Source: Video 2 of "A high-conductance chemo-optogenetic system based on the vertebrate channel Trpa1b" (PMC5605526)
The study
The authors pair the zebrafish cation channel Trpa1b (zTrpa1b) with small-molecule ligands that act on it under violet light, such as optovin, and test the pairing as a tool for controlling cells with light in zebrafish larvae and in cultured cells.

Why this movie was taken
It belongs to the tests of light aimed at one part of a single neuron. A living trpa1b-/- mutant zebrafish larva, pretreated with 10 µM optovin, carries ngn1:trpa1b-2A-EGFP, which puts zTrpa1b and EGFP mosaically into some Rohon-Beard sensory neurons. One such neuron in the trunk is filmed by laser scanning confocal microscope in a single plane. The grey signal is EGFP; it marks the cell expressing the channel and is not a calcium or voltage sensor. A red rectangle appears when and where the photo-activating light is applied, here on the cell body region. One panel, 21 frames, printed clock 0 to 34 s (about 1.7 s per frame); no scale bar seen in the frames supplied.

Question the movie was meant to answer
What, if anything, happens in the view when light is aimed at the cell body of this neuron?

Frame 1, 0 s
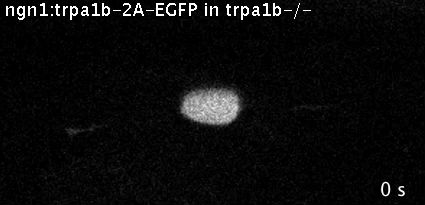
A single Rohon-Beard neuron sits at rest before stimulation, its oval cell body filled with EGFP and no light rectangle present yet. Rohon-Beard cells are the larva's early touch and irritant sensors: their somata lie in the dorsal spinal cord, central axons run head- and tailward along the cord, and a peripheral axon branches in the skin. The faint segments on either side of this soma are probably pieces of its longitudinal axons crossing the single optical plane; the skin arbor is not identifiable.

The 2A sequence releases EGFP from zTrpa1b, so the bright, nearly uniform soma shows which cell expresses the construct, but not where its channels sit or whether they are open. Because the larva lacks functional endogenous trpa1b, cells carrying the transgene should be the main optovin responders. In other work, violet light makes optovin open Trpa1b, letting in sodium and calcium and depolarizing the neuron. Spikes can then recruit spinal interneurons, motor neurons and trunk muscle.

The experiment asks whether channels at the soma alone can start that chain. EGFP cannot report firing, so the readout would be movement of the tissue carrying the cell. This frame supplies the baseline position.

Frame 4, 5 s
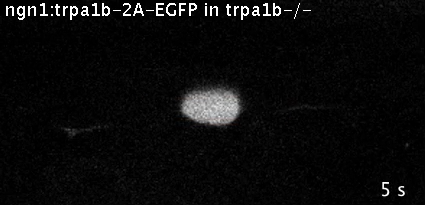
The neuron and the tissue holding it stay still through these 5 s, with no distinct stimulation rectangle yet visible. The soma keeps its place and outline in every frame, and the faint neurite pieces on either side only vary slightly in how much of them is visible, as expected when thin processes graze a single optical plane.

This quiet stretch works as an internal control. The cell already carries zTrpa1b, and the larva has been pretreated with optovin, yet imaging EGFP produces no visible motor response. In other work optovin's action depends on violet light, so the scanning light used to see EGFP probably opens too few channels to drive the escape circuit. Stillness does not prove the neuron is silent: small depolarizations, or spikes too few to recruit motor neurons, would leave EGFP unchanged. It does mean that a sudden displacement after the light comes on would stand out against a steady baseline.

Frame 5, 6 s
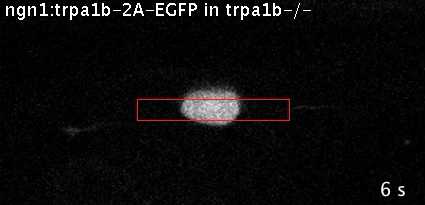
The neuron is now marked for photo-activation on its soma, yet neither the cell nor the tissue carrying it has moved. The rectangle crosses the middle two thirds of the cell body's width and reaches about three quarters of a soma length past each end, so a substantial stretch of any proximal neurite would be lit along with the soma. The forked neurite piece and nearly all of the opposite one lie outside. The soma keeps its position, outline and EGFP brightness, with no shear of the kind a twitch during the scan would leave.

In other work, light-driven single Rohon-Beard cells trigger a turn about 30 ms after stimulation (PMC4904276), and in the paper's whole-larva movie an optovin-treated larva expressing zTrpa1b moves within about 50 ms of a brief flash. A full second of effective light without any shift would therefore be surprising. The most likely reading is that this scan was taken before the light had been delivered, or just as it began. Too few functional channels in the soma membrane, or depolarization too weak to fire the axon, would also explain the stillness, and one frame cannot separate these.

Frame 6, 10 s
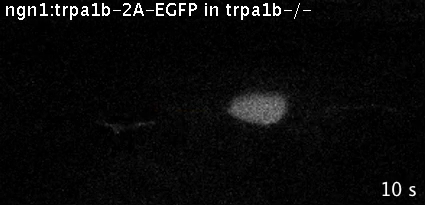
The larva has probably made a motor response, because the neuron and its surroundings have shifted together soon after light reached the soma. By 10 s, with the rectangle gone, the cell body sits about four fifths of a soma length along the axon axis, and the forked neurite piece has moved nearly as far. Shared displacement points to trunk movement carrying the neuron, not the cell migrating or contracting. The contraction itself fell in the roughly 4 s between scans, so its onset, peak and number of twitches are unseen.

The likely chain is zTrpa1b opening, the Rohon-Beard cell firing, and motor circuits driving trunk muscle. In other work, turns evoked by light on one Rohon-Beard cell needed relay through the hindbrain as well as the cord (PMC4904276). A response argues against the lit membrane having too few channels to act, although that membrane probably includes proximal neurite. The clean outline suggests the tissue was nearly still during this scan, without having returned to its starting place.

The soma has lost about 40% of its EGFP signal, while the forked piece outside the lit region has not dimmed overall. The photo-activating light has therefore probably bleached much of the soma's EGFP; the narrower, tapered outline suggests a changed optical slice as well. A spontaneous twitch remains possible after one stimulus, but the paper's companion movie, with light on another neuron's neurite, shows a similar shift in the same interval.

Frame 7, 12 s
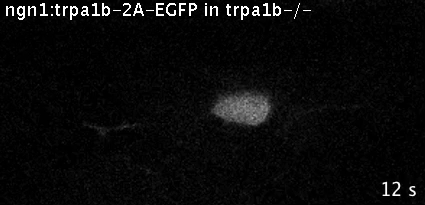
The trunk is recoiling after its probable motor response, carrying the neuron about a quarter of a soma length back along the axon axis, toward its starting place, with no light rectangle present. The soma and the forked neurite piece shift by the same amount and keep their spacing, so the tissue is moving almost as one block and the cell is not pulling on its processes.

The most likely cause is muscle relaxation and elastic recoil of the body after the contraction, which would follow once zTrpa1b drive to the motor circuit fades. The clean outline in both scans fits a slow drift, though a second small twitch between scans could leave the same step.

The soma keeps its tapered shape and its reduced EGFP brightness, so the focal plane probably still cuts the cell at much the same depth as at 10 s, with no quick replacement of the lost EGFP. The neuron also shows no obvious swelling or blebbing, so there is no visible sign of acute damage from the light.

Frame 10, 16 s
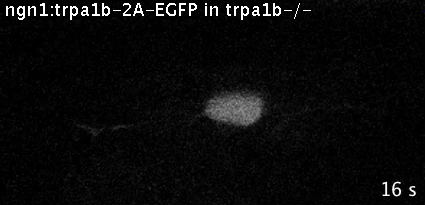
The trunk is still settling, but more slowly, and no new motor response is seen while the light stays off. The neuron creeps in the same direction as before, toward its starting place, by only about an eighth of a soma length in 4 to 5 s, compared with a quarter in under 2 s just before. The forked piece travels about as far, so the tissue is still carrying the cell.

A decelerating, one-way drift fits passive viscoelastic recovery of relaxed muscle and surrounding tissue better than a second small twitch. How long zTrpa1b stays open after the light is uncertain: reports describe optovin both as a reversible photoswitch (PMC5413904) and as irreversible (PMC12459677). The absence of a further twitch fits sensory drive having lapsed, but continued weak depolarization, or adaptation in the neuron or circuit, would look the same in EGFP.

The soma keeps its tapered shape and reduced brightness. A short, very faint stub at the end facing the forked piece may be a proximal neurite, but it barely exceeds the surrounding haze; if real, it is more likely grazing the optical plane than newly grown.

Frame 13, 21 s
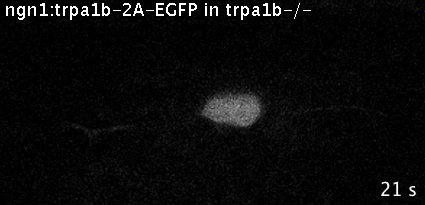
The trunk is now creeping very slowly, and the larva shows no new motor response over these 5 s without the photo-activating light. The soma moves only about a thirtieth of its length further toward its starting place, roughly a quarter of the distance covered in the previous interval, and the forked neurite piece shifts by a similarly small amount. The fast part of the recoil is over, leaving a slow tail of the kind viscoelastic tissue shows.

This gives the experiment a second interval without twitches. Optovin should still be present, yet EGFP imaging alone again brings no visible twitch, which modestly favours the earlier movement being light-evoked rather than spontaneous. Only another light pulse would test that properly, and would show whether the sensory-motor pathway can be driven again.

The soma keeps its smooth, tapered outline and similar EGFP brightness, with no delayed swelling or blebbing. The neurite on the side away from the fork fades in and out from scan to scan, as expected of a thin process grazing the optical plane rather than growing or retracting.

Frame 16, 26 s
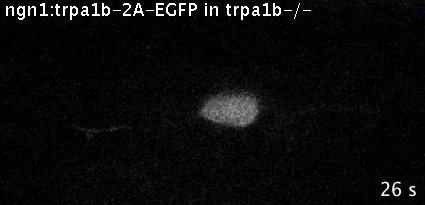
The trunk remains in the slow tail of its settling, with no new motor response and no photo-activating light over these 5 s. The soma creeps about another thirtieth of its length toward its starting place, and the forked neurite piece shifts by a similar amount, so the tissue is still carrying the cell. The pace is about the same as in the previous interval. Slow viscoelastic relaxation remains likely, although residual muscle tone or gradual slipping of the larva in its mount could also contribute. The neuron was still before the pulse, which argues against a constant stage drift.

The larva's continued lack of twitching under EGFP imaging lengthens the twitch-free stretch before a possible second pulse. The soma keeps its outline and brightness, giving no sign of delayed injury, while the fading neurite on the side away from the fork probably reflects a small change in focal depth.

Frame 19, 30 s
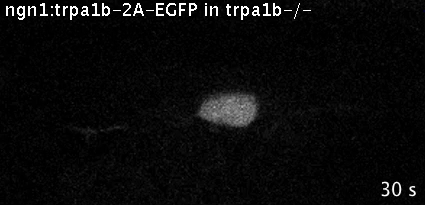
The trunk is still settling, a little more slowly, and the larva again makes no visible motor response while the photo-activating light stays off. The soma moves about a fortieth of its length further toward its starting place. The step is small but runs the same way in every scan, and the forked neurite piece follows, so this is a continuing creep of the tissue rather than scan-to-scan jitter. A creep that keeps slowing fits passive viscoelastic recovery better than steady slipping of the larva in its mount, though slipping or slowly fading muscle tone cannot be excluded.

The roughly 20 s without a twitch since the displacement suggests that zTrpa1b drive, if it caused the movement, did not set off repeated twitching. Silence of the neuron itself cannot be inferred from EGFP. The soma keeps its smooth outline and similar brightness, so there is still no visible sign of injury. With only one pulse seen so far in this movie, the link between light and movement rests on timing.

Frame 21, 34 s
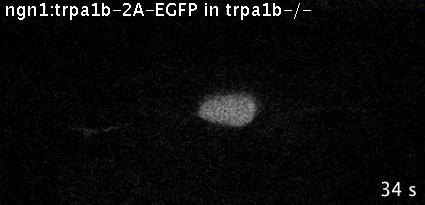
The trunk has nearly come to rest, and the larva makes no further visible motor response before the movie ends, with the photo-activating light still off. The soma creeps only about another hundredth of its length toward its starting place, slower than in the previous interval, and the forked neurite piece keeps pace within measurement error. The continued slowing is what passive recovery predicts, and steady slipping in the mount now looks less likely. The cell still lies almost three tenths of a soma length from where it began, so recovery is incomplete when filming stops.

The movie ends without a second pulse. Its answer is therefore one abrupt tissue displacement soon after light on the soma, with quiet before and about 24 s without another visible twitch after. Light-opened zTrpa1b making this Rohon-Beard cell fire and recruit trunk muscle remains the likeliest cause. In the paper's whole-larva movie, a trpa1b mutant without the transgene stays still after a flash that makes a zTrpa1b-expressing larva swim off. That supports the channel's role, but this neuron was filmed once, without its own optovin-free or unlit control, and EGFP shows neither channel opening nor spikes.

The soma keeps its smooth outline and the reduced brightness it has had since the light, so no visible injury has followed, though subtler damage would be missed.

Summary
Rohon-Beard neurons detect touch and irritants and feed circuits that drive trunk muscle. In this mutant, zTrpa1b is restored mosaically. In other work, violet light makes optovin open the channel and depolarize the cell. EGFP marks the expressing neuron but reports neither channel opening nor spikes, so tissue movement is the only readout here.

From 0 to 5 s the neuron stayed still despite optovin and EGFP imaging. At 6 s the light region was marked across the soma, with no displacement yet. By 10 s the light was off, and the soma and distant neurite had shifted together by about four fifths of a soma length, probably carried by a trunk contraction that fell between scans. The tissue then drifted back toward its starting place, by a quarter of a soma length to 12 s, an eighth to 16 s, and ever more slowly until 34 s. A fast recoil followed by a slow creep fits muscle relaxation and viscoelastic recovery. The soma ended almost three tenths of its length from baseline, about 40% dimmer just after the light and still about a third dimmer at the end, with no visible swelling or blebbing.

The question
After light is aimed at the soma, the neuron and surrounding tissue shift abruptly along the axon axis, then settle partway back without another visible twitch. The movie shows this clearly: compare 0 and 6 s with 10 s, then 12 to 34 s. It answers the causal question only partly. The timing suggests that light-opened zTrpa1b made this cell fire and trigger a trunk response. Companion movies support this: light on another neuron's neurite gives a similar shift and recoil in the same interval (Video 3), and after a brief flash an optovin-treated mutant without the transgene stays still while one expressing zTrpa1b moves within about 50 ms (Video 1). None is an optovin-free control, or a non-expressing control lit at one cell, and muscle is not seen. The lit region also extends about three quarters of a soma length past each end, so stimulation of the soma alone is not established.

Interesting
1. The tissue recovered only partly and was still creeping back, ever more slowly, when filming stopped. The offset could be unfinished viscoelastic recovery, residual muscle tone or a slip in the mount. The offset is clear, its cause uncertain; the neuron in Video 3 also recoils and stops short. Longer filming of muscle and fixed landmarks, with and without a paralytic, would separate these.

2. No second twitch appeared in about 24 s after the displacement. Channel drive may have ended with the light, or the neuron or circuit may have adapted or desensitized. Reports disagree on whether optovin is reversible (PMC5413904) or irreversible (PMC12459677), so confidence in any one is low, and slow scanning could miss brief twitches. Calcium imaging of the neuron during repeated pulses, with fast behavioural video, would test this.

3. The soma stayed dimmer and more tapered after the light, even as the tissue moved back. Bleaching by the photo-activating light probably explains much of the dimming: the neurite piece outside the lit region did not dim overall, and in Video 3 an unlit soma kept its brightness through an even larger displacement. The narrower outline suggests a lasting change in depth or rotation too. Z-stacks before and after, plus a second fluorophore that the violet light does not bleach, would measure each and show whether the cell itself changed shape.

